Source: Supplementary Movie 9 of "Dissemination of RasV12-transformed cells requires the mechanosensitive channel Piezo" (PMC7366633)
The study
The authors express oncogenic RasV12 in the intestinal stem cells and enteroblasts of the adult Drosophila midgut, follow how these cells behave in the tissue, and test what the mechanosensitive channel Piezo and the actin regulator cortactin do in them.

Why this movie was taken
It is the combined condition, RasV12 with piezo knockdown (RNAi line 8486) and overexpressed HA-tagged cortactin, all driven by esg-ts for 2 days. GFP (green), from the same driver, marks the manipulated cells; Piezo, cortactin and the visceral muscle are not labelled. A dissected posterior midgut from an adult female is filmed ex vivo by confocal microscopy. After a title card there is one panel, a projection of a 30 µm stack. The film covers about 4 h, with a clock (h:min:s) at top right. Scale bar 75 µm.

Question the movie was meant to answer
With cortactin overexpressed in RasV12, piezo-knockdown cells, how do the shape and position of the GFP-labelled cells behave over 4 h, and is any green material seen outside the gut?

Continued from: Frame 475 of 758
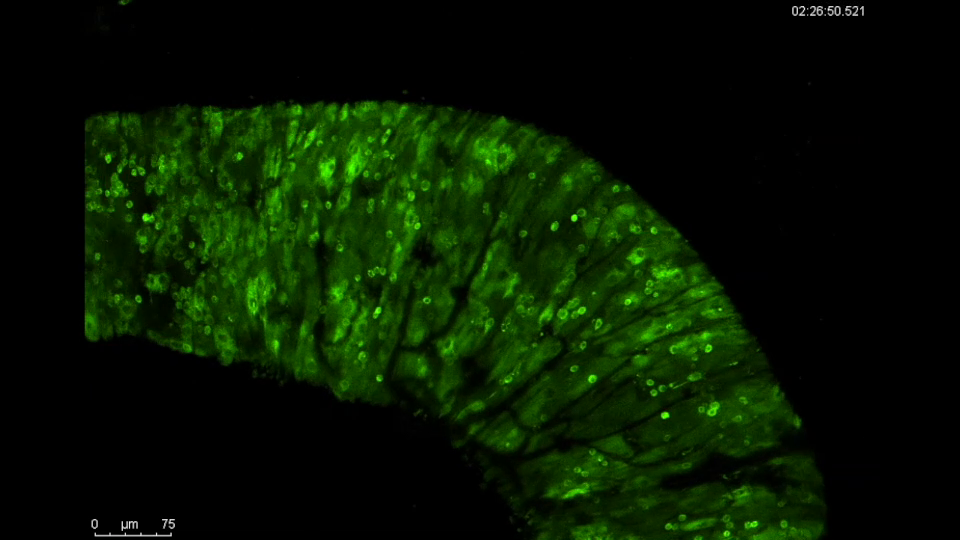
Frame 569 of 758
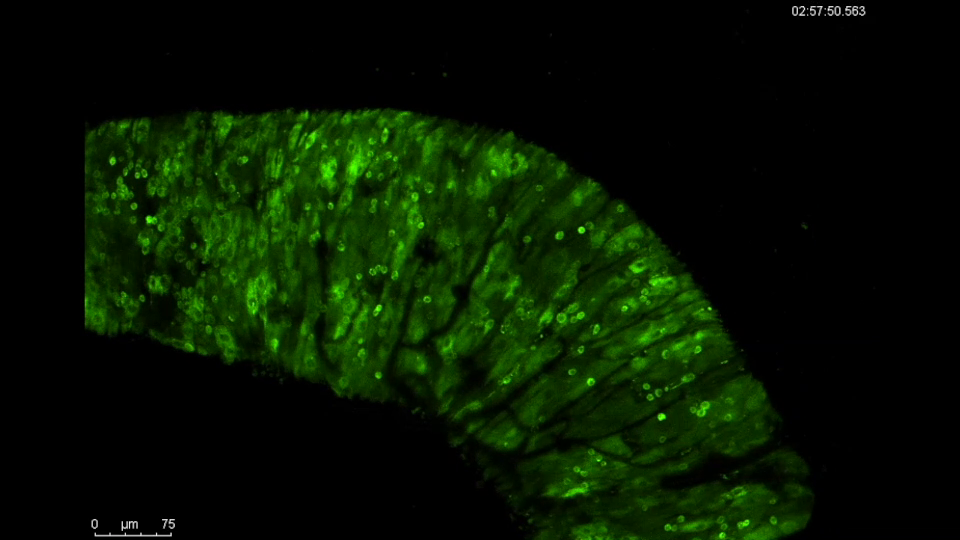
The gut settles after its abrupt roll, and the outer side of the bend draws inward while the inner curve barely moves. Cells near the outer edge shift about 8 µm in the first five minutes and roughly 13 µm more over the next 26, whereas cells deeper in the bend move only 1-2 µm. The outer margin also becomes more scalloped. Tightening of the evenly spaced circular visceral muscle could produce both, though slight rolling would also explain why some round cells at the edge fade from view.

The manipulated cells otherwise keep their shapes and neighbours. The bright cell near the outer curve intermittently looks double but returns to one, so this is not division. On the anterior side, the elongated cell keeps its thin process or stretched edge pointing toward the small round group, without net growth. The small round bodies on the inner posterior edge also stay, now lined up in a short row.

The medium around the gut now holds more loose GFP-positive specks: about 12 at a time by the end of the interval, against 3-4 before the swing. One of the flecks that appeared with the roll comes to rest about 40 µm off the outer edge, while another particle drifts about 90 µm past the outer bend, independently of the wall. Shed vesicles or debris freed by the roll would both fit. The two larger outside objects have left view again. No cell visibly exits.

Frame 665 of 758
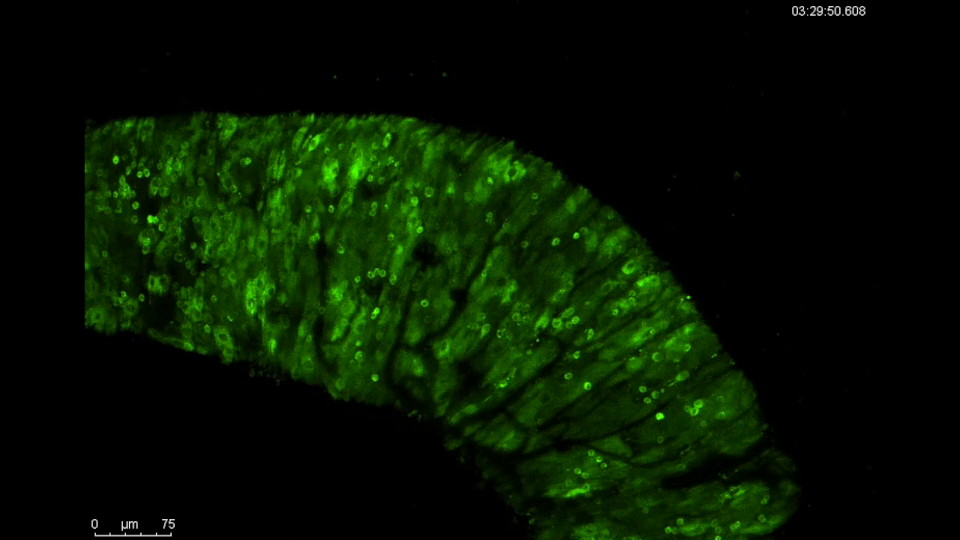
The outer side of the bend keeps drawing in, steadily now rather than in jerks. Over 32 minutes its margin retreats by about 10-15 µm and cells beneath it shift by 5-15 µm, while cells deep in the bend, the inner curve and the posterior arm move only a few micrometres or not at all. This gradient fits slow shortening of circular visceral muscle or the tube rolling under. A round cell near the margin fades from view, which favours some rolling.

The manipulated cells still keep their neighbours. The elongated anterior cell and the round group it points toward move together by about 5-6 µm, and the thin process does not lengthen, so extra cortactin is not visibly driving protrusion growth there. The cell near the outer curve doubles briefly once more, then returns to one, again arguing against division.

A bright speck about 3 µm across travels with the receding wall and ends right on its rim. It is too small for a whole cell, so it is probably a fragment or process seen edge-on. The row of small bodies on the inner posterior edge persists unchanged, more like settled vesicles than blebs that swell and retract. Loose specks outside remain about as numerous; one drifts another 80 µm or so independently of the gut. No cell visibly exits.

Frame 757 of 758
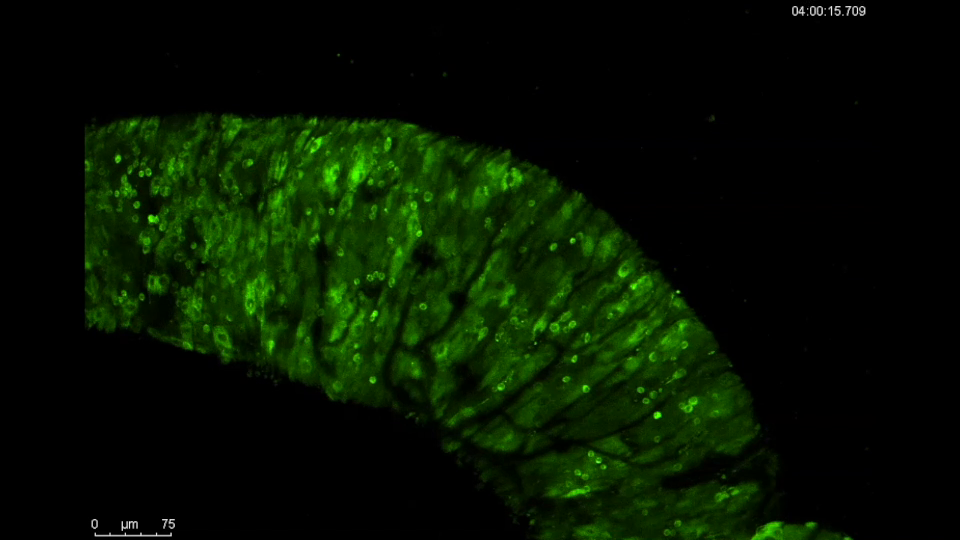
The outer side of the bend keeps drawing inward until the end of filming. Around the curve the rim recedes by about 6-9 µm and cells just beneath it by roughly 5-10 µm, while the posterior arm barely moves, so slow muscle shortening or rolling remains the likely cause. The manipulated cells again keep their neighbours and their round or elongated forms. The rim speck travels with the wall and now projects slightly beyond it; at about 3 µm, it could be a fragment or protrusion.

In roughly the last 15 minutes, a large, bright GFP-positive structure about 100 µm long enters beside the anterior end. Its size and smooth boundary suggest another gut segment or a Malpighian tubule swinging into view, rather than expelled cells.

Across these 4 h, small GFP-positive material does gather outside: a row of about six round bodies on the inner posterior edge, beads along the inner bend, and a dozen or so loose specks in the medium. These could be blebs and large vesicles from the cortactin-supplied cells, or fragments exposed and freed by rolling. No whole cell is visibly caught leaving, which does not exclude earlier or out-of-plane exit, and one gut cannot show whether cortactin restores dissemination without Piezo.

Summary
The adult midgut is renewed by basal stem cells and enteroblasts, which must cross basement membrane and visceral muscle to leave. Here RasV12, piezo RNAi and extra cortactin, which supports branched actin, had acted for two days before filming. At 0:00 labelled cells already crowded the wall, some round and some stretched across the tube. GFP probably also persisted in maturing progeny.

The tissue moved more than the cells within it. The explant slowly opened its bend for about an hour and had nearly settled by 2:00, while the outer curve twitched locally every few minutes. At 2:24 the posterior arm shifted, then swung 35-45 µm by 2:24:50, and partly recoiled within two minutes. The clock step suggests that a new recording block began at that point, so the speed is uncertain. The outer bend drew inward until 4:00. Muscle contraction, release of a snagged explant, handling and rolling are all plausible causes. Most cells that could be followed kept their neighbours and broad shapes, with no clear division or sustained protrusion growth.

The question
Shape and position: rounded and elongated cells both persist, and recognisable groups around the bend keep their arrangement from 3 min (frame 41) through 1:28 (frame 299) to 4:00 (frame 757). Large displacements, as at 2:24:50 (frame 469), are shared with the wall.

Material outside: yes, but small. Round bodies of about 4-7 µm collect on the inner edge of the posterior arm, from one or two at 0:50 (frame 181) to six or seven at 2:00 (frame 395), and stay to the end; beads also line the inner bend. Loose specks rise from 3-4 to about 12 after the roll. Two roughly cell-sized objects lie farther off by frames 203-299. In companion movies of the same paper, RasV12 alone shows larger and more numerous outside bodies and RasV12 with piezo RNAi few, so partial return of blebbing or vesicle release with cortactin is plausible. But these are single guts filmed at other magnifications, rolling may expose or free such material, and no bead is clearly seen pinching off. No whole cell is seen crossing. The large structure entering at the end is probably another gut segment or a Malpighian tubule.

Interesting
Labelled cells kept their neighbours through the fast swing around 2:24, while some tilted obliquely. Their adhesion may resist acute strain despite oncogenic Ras. I am fairly sure of the passive movement, less of the adhesion. Controlled stretching with junction and calcium reporters, with and without piezo knockdown, would test this.

Small, ring-like cells were more crowded in the posterior arm, whereas around the bend they lay singly or in short groups among broader, dimmer profiles. This could reflect regional stem-cell behaviour or different maturation. Confidence is moderate, because rolling exposes different wall. Delta, Su(H) reporter and Pdm1 staining, mapped by region, would identify the cells.

The bodies on the inner posterior edge lasted over two hours in one place, once formed or exposed, which suits tethered vesicles better than blebs that swell and retract. Confidence is moderate that they are outside the epithelium, low that cortactin caused them. A membrane marker with muscle and basement membrane labels, filmed every few seconds with and without cortactin, would show whether they pinch off.

